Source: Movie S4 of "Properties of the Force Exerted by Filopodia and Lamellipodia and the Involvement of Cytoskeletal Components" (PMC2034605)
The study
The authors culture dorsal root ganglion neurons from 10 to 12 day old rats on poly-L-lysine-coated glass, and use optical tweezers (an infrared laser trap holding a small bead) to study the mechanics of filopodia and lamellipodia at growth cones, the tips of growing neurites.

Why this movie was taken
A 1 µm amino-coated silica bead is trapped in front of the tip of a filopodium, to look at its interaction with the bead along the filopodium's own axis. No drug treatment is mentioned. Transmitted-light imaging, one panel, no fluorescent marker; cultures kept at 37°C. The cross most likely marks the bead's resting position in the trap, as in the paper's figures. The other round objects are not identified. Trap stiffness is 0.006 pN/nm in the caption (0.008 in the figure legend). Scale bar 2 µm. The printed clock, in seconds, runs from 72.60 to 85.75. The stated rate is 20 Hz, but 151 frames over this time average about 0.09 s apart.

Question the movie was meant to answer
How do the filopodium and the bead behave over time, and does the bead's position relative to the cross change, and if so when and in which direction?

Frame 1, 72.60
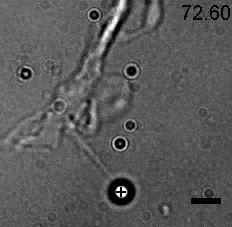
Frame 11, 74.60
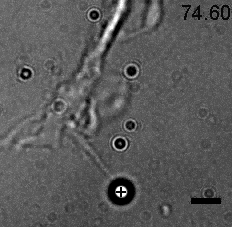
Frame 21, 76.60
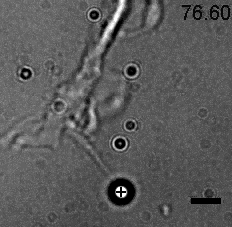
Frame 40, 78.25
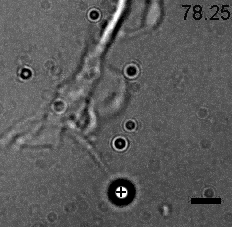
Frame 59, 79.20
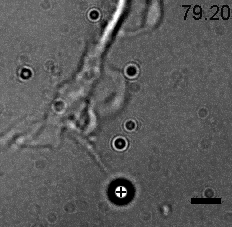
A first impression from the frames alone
The veil may be spreading backward along the neck, not only flowing rearward. Frames: the margin advances about 1 µm toward the neurite, and the neck's strong dark side outline ends where the margin meets it; below that meeting point the outline weakens. Meanwhile the veil's outer rim draws slightly inward and its fold moves back much less than the margin. Established knowledge: retrograde flow normally carries actin inward from a sheet's protruding edge, so a side veil's flow should have a large component toward the growth cone's body, whereas this edge travels along the neurite. Inference: this could be a lateral edge protruding or unrolling backward over the neck, a rearward counterpart to a travelling fin. The notes' match to a published flow rate would then be coincidental.

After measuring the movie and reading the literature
Side veil's back edge creeps along neurite neck
In one growth cone, the back edge of a thin side sheet moved about one micrometre toward the neurite in 13 seconds; the sheet's other edges shifted backward or inward as well and its area did not grow, so ordinary sheet movement is somewhat more likely than a new outgrowth running backward, but unlabelled images cannot settle it.

The deciding test, actin speckles against a membrane label, cannot be run on this unlabelled movie, and there is one event: one veil, one cell, 13 s.

A thin sheet lies beside the neck of the growth cone, closed at the back by a dark line. The first reader saw that line advance toward the neurite and asked whether the veil spreads backward. The advance is real: 15 pixels, 1.0 µm by the scale bar, 4.8-4.9 µm/min measured straight up the image and 3.4-3.6 along the neurite by patch tracking. Neck and fixed marks stay still. The fold inside the sheet does lag: outside a short burst the margin goes about four times as fast. The outer rim draws in, and, which the reader did not list, the lower rim also moves rearward by about 0.5 µm. 

Two points go against backward growth. The sheet's outlined area falls slightly, 3.6%, rather than growing. And the neck outline is not lost below the line: a short gap opens after about 81.6 s, and farther down it stays as dark. Two points go against my own alternative, that the sheet simply shifts as a whole. The margin outruns the fold, and most step-by-step correlations between parts fade once the burst at 81-82.4 s is left out; some background pairs reached nominal significance too. What remains is that all five tracked parts end rearward and all five speed up in the burst. Backward growth paired with loss in front also fits the area. A sliding ridge or fibre is a third option.

I therefore put ordinary lamellipodial retraction, flow and ruffling at about one half, backward growth or unrolling at a quarter and a sliding ridge at a fifth; mechanism is inference. 

The round object the line meets is most likely dirt on the optics, since it and other marks recur at the same place relative to the trap in Movie S3.

None of five other movies repeats this, but only S6 has a comparable sheet. The source paper, read through, shows the veil in Fig. 2d-e without comment. The nearest paper opened, PMC4713067, gives DRG lamellipodial flow of 0.08 µm/s, excursions near 1.5 µm and lifting in retraction; protrusion overlaps in speed, so rate cannot decide. What is left as new is one back edge moving along one neck.

Caveat: the nominal 1 µm bead looks nearly 2 µm wide by the scale bar (visual estimate, perhaps defocus), so speeds could be too high.

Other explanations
1. Backward protrusion or unrolling of the side edge (the reader's idea), about 25%. For: the margin outruns the fold about fourfold outside the burst, the neck end leads, the sheet lengthens 6-7 px. Against: no net area gain; front and outer rims withdraw; the neck outline below the short gap is not weakened. Growth behind balanced by loss in front is not excluded. 
2. The line is a ridge, ruffle or fibre sliding or swinging over or under another sheet, about 20%. For: its tilt changes, its outer end is free late, a faint continuation over the neck is suggested, and fold and margin are largely uncoupled outside the burst. Against: it closes the sheet outline and keeps a bright band below it. 
3. Drift, focus, splice: under 5%; neck and fixed marks are still. 
4. Margin caught on and released from the round object: unlikely. That object, two others and the trap recur at the same offset (18,43 px; trap 17,43; match 0.96-1.0) in Movie S3 with a different cell arrangement, so most likely optical dirt. An unmoved stage is not fully excluded: two other marks (25,73 and 94,15) did not match, as their expected windows lie partly or wholly outside the S3 frame, one faint spot (209,193) matched elsewhere, and two weaker marks matched at 0.71-0.77.

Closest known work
Nearest: PMC4713067 (opened by passages), same type of preparation: DRG lamellipodia protrude and retract in cycles, flow rearward at 0.08 µm/s, extend about 1.5 µm before retracting, and lift up and ruffle in retraction. Same: speed, distance, ruffling. Left as new: only the rear margin of one side veil travelling along the neck faster than the fold inside it. 
PMC3749134 (opened by passages): lateral and vertical pushes and retractions; no such edge in the passages. 
PMC5741660 (opened by passages): fin-like actin waves on hippocampal neurites, mainly toward the tip at 2-3 µm/min; opposite in direction. 
PMC4805541, PMC5372798, PMC12457675: search hits, not opened.

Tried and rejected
Frame-ordered jump near frame 110: partly sampling; a real burst remains at about 81-82.4 s. 
Whole-sheet coupling from step correlations: presented first, then weakened, because most drop without the burst and background pairs also reached p=0.03. 
Box area (1485, 1348, 1395, 1425, 1440, 1386, 1442 px²): crude; its own column count rises 834 to 927 because it covers only rows between margin and lower rim and ignores the side; replaced by the radial outline. 
Fold displacement from vertical intercepts (14-15 px): rejected, because the slanted fold turns and shifts sideways. 
Bead-pinned margin: unlikely, see rivals. 
Speed matching: not discriminating. 
Brightness of newly covered area: the line crosses the box. 
S6 ridges as a flow control: a jump near frame 31 suggests a splice, so no rate taken.

